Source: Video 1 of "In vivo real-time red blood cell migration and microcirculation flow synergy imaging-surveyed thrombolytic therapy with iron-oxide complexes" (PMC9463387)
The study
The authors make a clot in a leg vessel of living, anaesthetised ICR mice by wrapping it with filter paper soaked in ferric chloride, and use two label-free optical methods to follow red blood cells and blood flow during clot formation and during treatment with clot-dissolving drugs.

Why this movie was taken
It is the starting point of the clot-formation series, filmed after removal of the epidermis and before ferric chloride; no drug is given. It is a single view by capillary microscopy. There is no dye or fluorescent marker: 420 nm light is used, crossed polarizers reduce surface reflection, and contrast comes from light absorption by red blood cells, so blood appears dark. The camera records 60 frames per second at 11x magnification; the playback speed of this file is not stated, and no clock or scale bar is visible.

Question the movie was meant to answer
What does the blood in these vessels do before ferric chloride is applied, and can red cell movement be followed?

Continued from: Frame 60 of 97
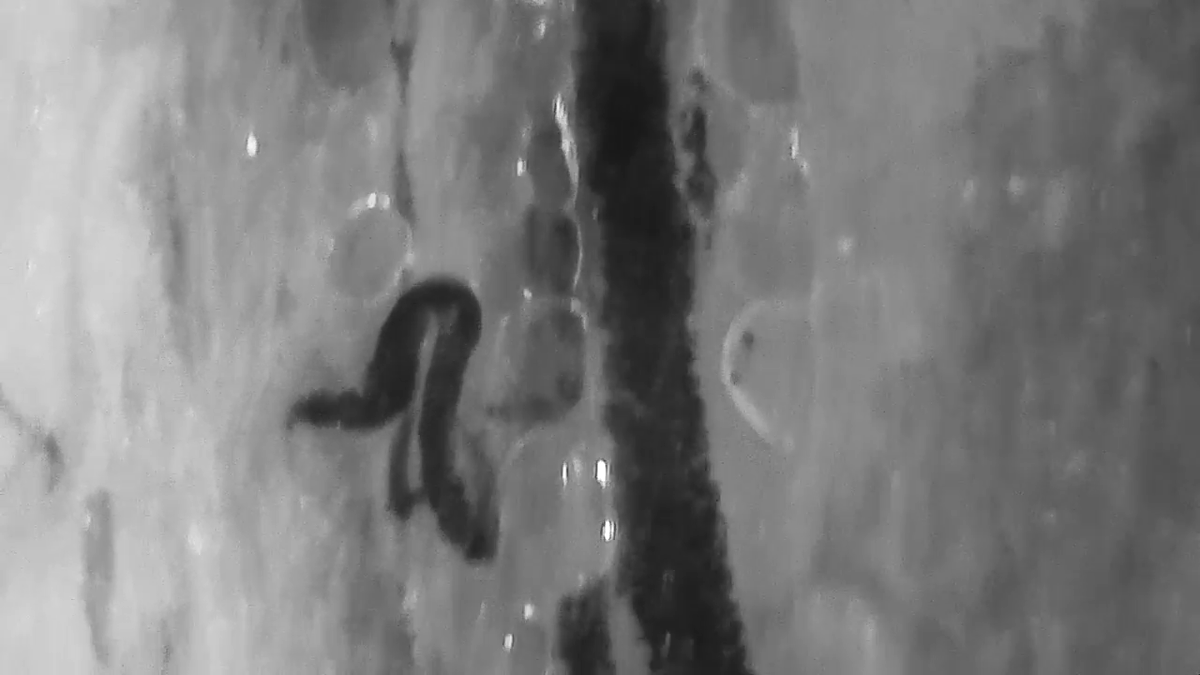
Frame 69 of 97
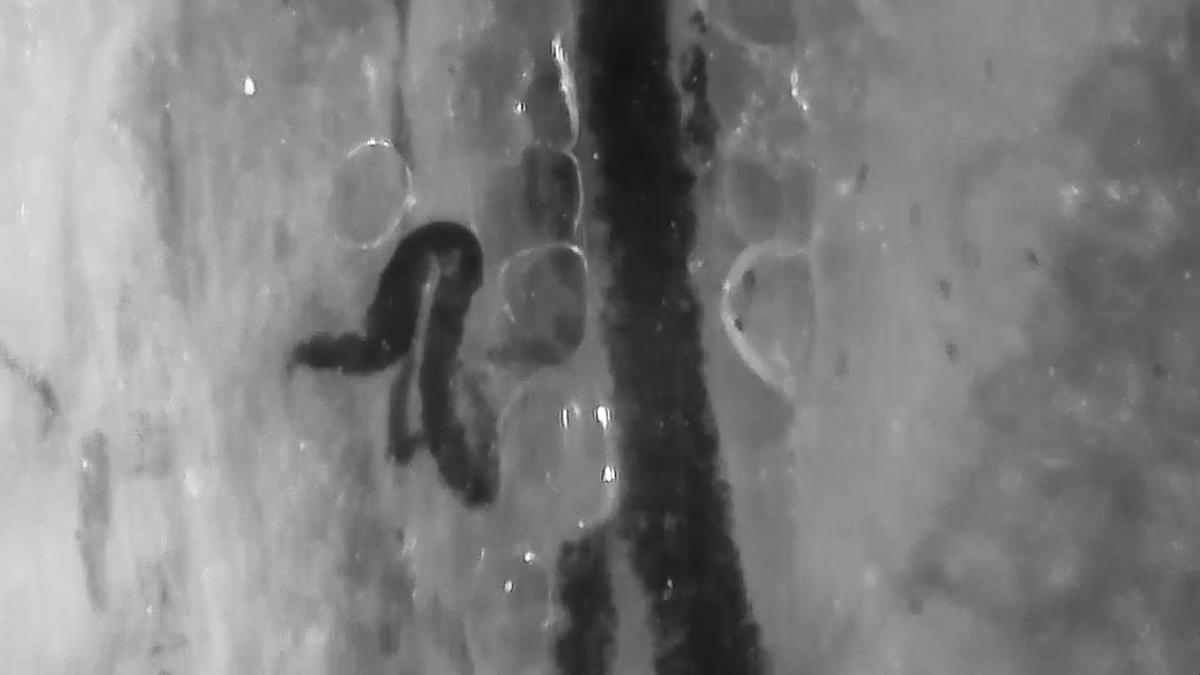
The tissue keeps carrying the vessel bed along the trunk's axis in separate tugs: one early, one near frame 63, and a third that is growing as the interval ends. Between them the bed seems to stand still, but part of that lull is repeated stored frames. The surface fluid moves farther than the tissue: around frame 63 several loose probable red cells travel about four or more times as far as the hairpin. Which cell is which across the earlier blur is uncertain.

Trunk blood continues against both movements: notches along its margins advance about a tenth to a fifth of a trunk width at most fresh images. Its edges now look scalloped because these uneven red cell margins are passing along them.

The two dark bodies on the adipocyte beside the trunk stay on it while the gap between them widens slightly, so they are probably loosely held.

The dark segment at the trunk's lower margin appears to meet the trunk at its tip, with the gap widening below, favouring a side branch; overlap at different depths remains possible. The trunk's dark column is about a tenth narrower than at the start, while the hairpin's limb is not; no clot is visible.

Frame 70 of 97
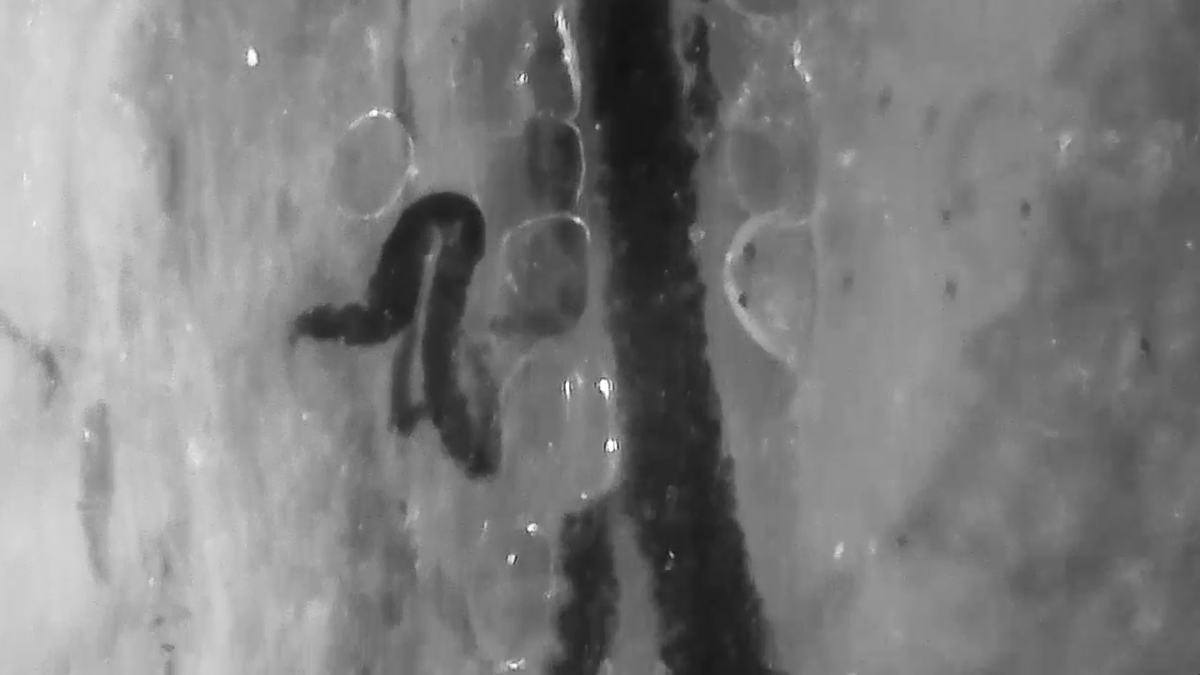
The tissue's latest tug gathers pace. Trunk, hairpin and flanking adipocytes advance together by about a third of the trunk's width, almost purely along its axis and with their spacing preserved. This is nearly rigid displacement, in the same direction as before, not a vascular response; what pulls the tissue is not visible.

Trunk blood keeps flowing the other way through the pull. Relative to the tissue, the scalloped pattern on both margins has moved on by between a tenth and a fifth of a trunk width, so displacing the vessel bed has not stopped the red cells.

The loose probable red cells over the far side of the trunk seem to travel about twice as far as the tissue in the same direction, though I can match only a few. Surface fluid is therefore still slipping over the tissue. The two dark bodies on the adipocyte keep pace with its rim in this step, as cells resting on it would.

The shift exposes more of the dark segment at the trunk's lower margin. It diverges from the trunk below its tip, as a side branch would. Neither main vessel empties or shows visible clot.

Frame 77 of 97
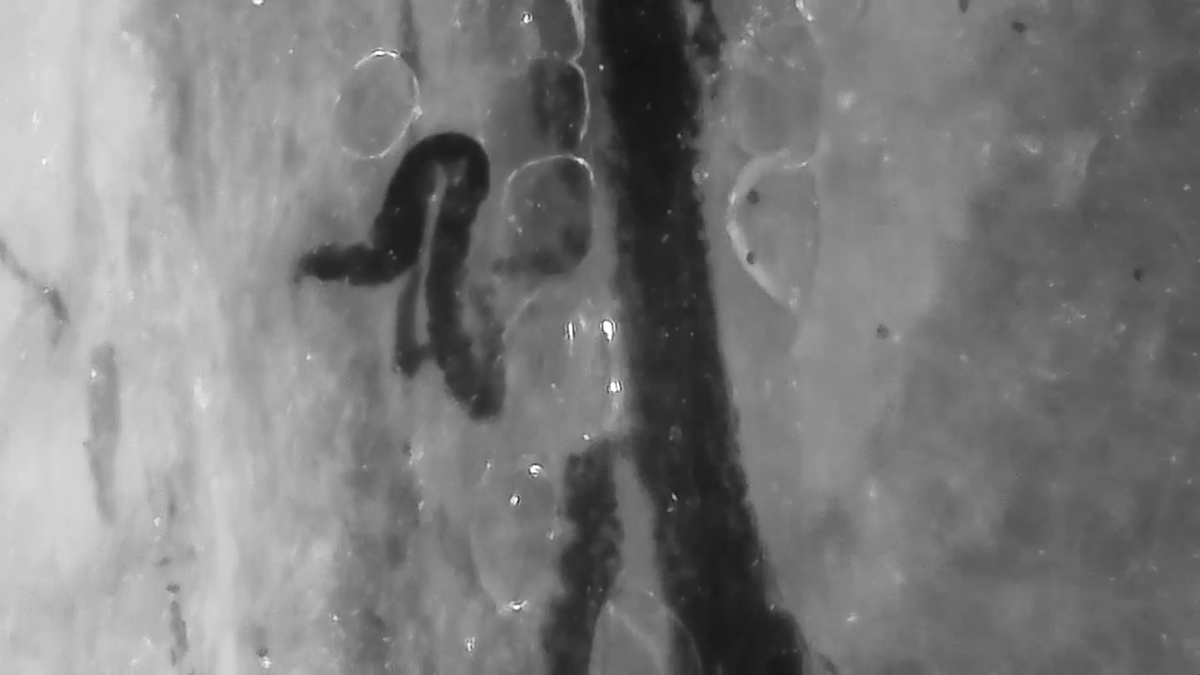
The tissue completes its pull within about two frames and then nearly stops, but both fluids keep moving. Trunk, hairpin and adipocytes shift together by just over half the trunk's width. After they settle, a probable red cell lying freely beside the trunk still travels roughly another half trunk width, while one farther out moves much less. With the tissue almost still, displacement cannot explain this motion, so the fluid film is probably draining or relaxing after the tug.

Inside the trunk, the uneven red cell margins advance in the opposite direction during and after the pull, toward the fork that has come into view. The tug has therefore not interrupted trunk flow.

The two dark bodies on the adipocyte stay on it, yet the gap between them widens by about a fifth, which again suggests they are only loosely held.

The shift reveals a bright-rimmed probable adipocyte in the wedge between trunk and lower segment, fitting a vascular fork. A bulge on the trunk's opposite side may be another branch or overlap. Whether the fork splits or joins streams cannot be told from the trunk alone. Trunk and hairpin stay filled, without visible clot.

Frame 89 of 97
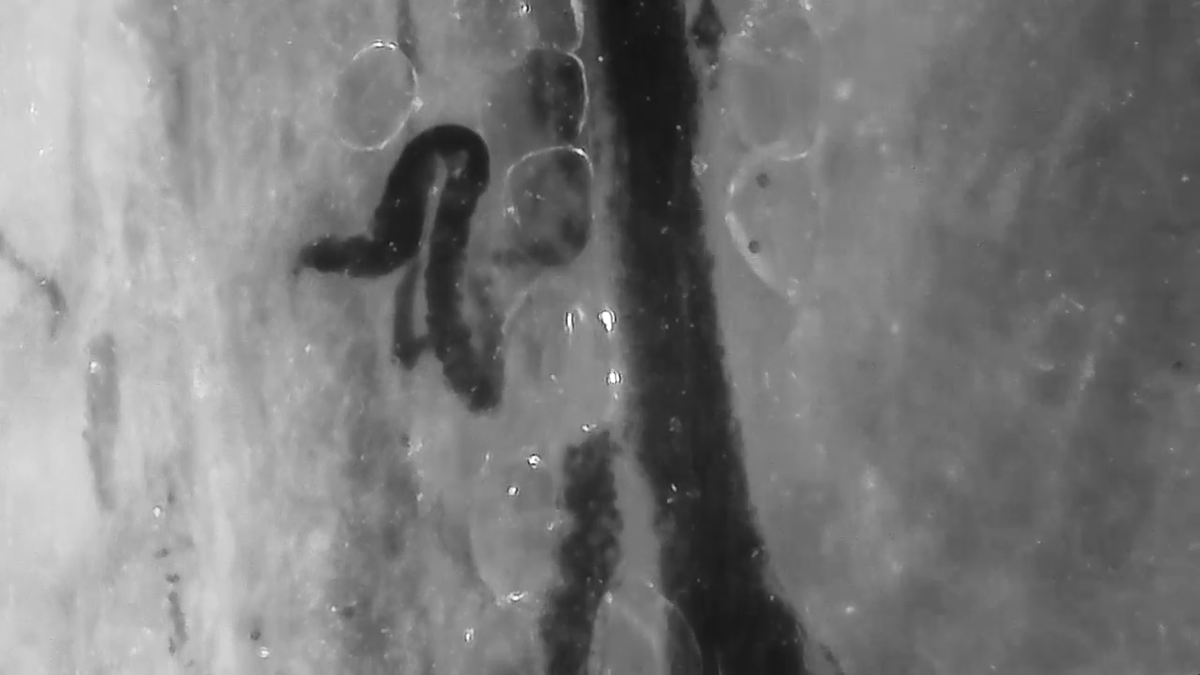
With the tissue almost at rest, blood in the trunk and blood in the lower segment behave differently. Along the trunk, scalloped red cell margins keep advancing toward the fork, mostly by about 0.1 to 0.2 of a trunk width per fresh image. The lower segment's mottling, by contrast, stays fixed. Red cells there are probably stagnant, perhaps held up after surgery, although fixed overlying tissue could mask flow beneath. The hairpin's texture is equally fixed.

The surface film has its own motion. The probable red cell nearest the trunk travels about two trunk widths opposite to the trunk's blood, while the vessel bed creeps only about a tenth of one. Its apparent halts coincide with repeated frames. A cell farther out drifts mainly toward the trunk, and the outermost one I can follow barely moves, so this flow is strongest near the trunk and converges on it from the side; earlier it fanned outward.

Of the two dark bodies on the adipocyte, the upper creeps slightly away from the rim, supporting loose attachment. The vessels remain filled, with no visible clot.

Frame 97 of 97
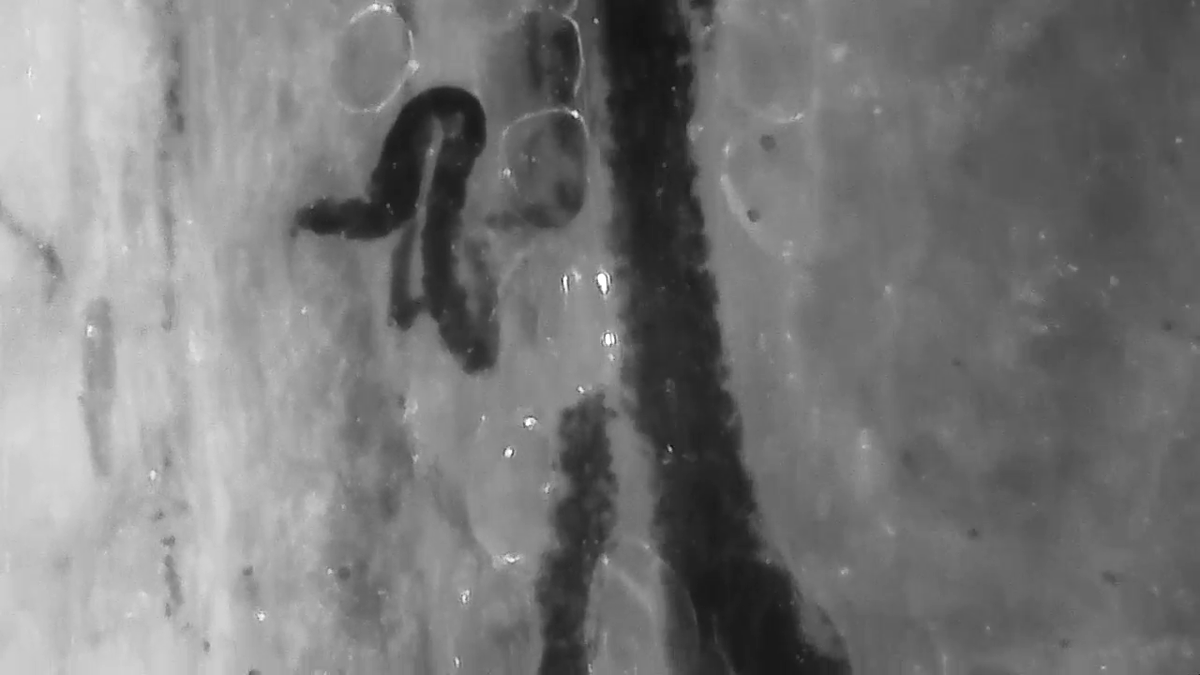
Blood still runs along the trunk toward the fork as the recording ends. The scallops on its margins are not fixed: on both sides they advance along the vessel from image to image, by about a tenth to a fifth of a trunk width at the larger steps, while the wall-side tissue stays put. They probably mark uneven red cell packing at the edge of a moving column, made clearer by the view. Beside it, the lower segment keeps the same mottled pattern, so its red cells again look stationary.

The tissue makes two more pulls along the trunk with a near standstill between them, partly repeated frames, carrying the vessel bed just over a third of a trunk width in all. The direction has not reversed, so this is net displacement and breathing is not shown.

The two dark bodies on the adipocyte separate a little further, supporting loose attachment. I cannot reliably match the other loose cells.

The trunk's dark column is about 15% narrower than at the start, with the hairpin's limb unchanged; brighter surroundings may account for part of this. The baseline ends with filled vessels, a flowing trunk and no visible clot.

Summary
Blood flows along the trunk of the exposed mouse leg throughout the movie. Uneven red cell packing at both margins travels toward the fork that comes into view late, by roughly 0.07 to 0.2 of a trunk width per fresh image, while neighbouring tissue stays fixed. The hairpin and the lower segment, probably a side branch, are filled but show no moving pattern.

Outside the vessels, dark bodies, probably red cells spilled during preparation, float in surface fluid and drift opposite to the trunk's blood from the first frames. They surge at frames 58–59 and keep moving at frames 77–87 while the tissue nearly rests.

The tissue itself shifts in tugs: one oblique at frames 10–16, then others along the trunk at frames 59–63, 68–72, 92 and 97. They all go one way and the bed never returns, so breathing is not shown; slippage, twitches or repositioning are possible. Times are frame numbers because playback speed is unknown and many stored frames repeat. No clot is visible.

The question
Before ferric chloride, the trunk is filled, flowing in one direction and free of visible clot. Red cell movement can be followed there as a packing pattern at the margins (most clearly frames 48–59 and 76–97), but not as single cells, and not in the dense core. The direction is consistent; the absolute speed is unknown without a time base, and whether the trunk is an artery or a vein stays open. In the hairpin and lower segment no red cell movement was found. Probable single red cells can be followed only outside the vessels, where their drift reports surface fluid rather than circulation.

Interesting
First, red cells in the lower segment look stationary beside a flowing trunk (frames 76–97): its mottling holds still while the trunk's margins move on. Surgical stasis or a local plug before ferric chloride could explain it, or fixed overlying tissue could hide flow; confidence is moderate. If real, parts of this bed already start without flow. Laser speckle flowmetry or labelled red cells would test it.

Second, probable red cells lie outside the vessels before injury. If preparation caused bleeding, released ADP and exposed tissue factor could prime clotting and shift the baseline. I am confident they are extravascular, less so that they are red cells. Labelling red cells and platelets, then rinsing the surface, would test this.

Third, the trunk's dark column narrows by about 15% over the movie while the hairpin's limb does not. Mild constriction, stretch by the tugs or a wider plasma-rich margin could do this, but the brightening surroundings may exaggerate it; confidence is low. Plasma dye with focus-locked imaging would separate wall from red cell column.

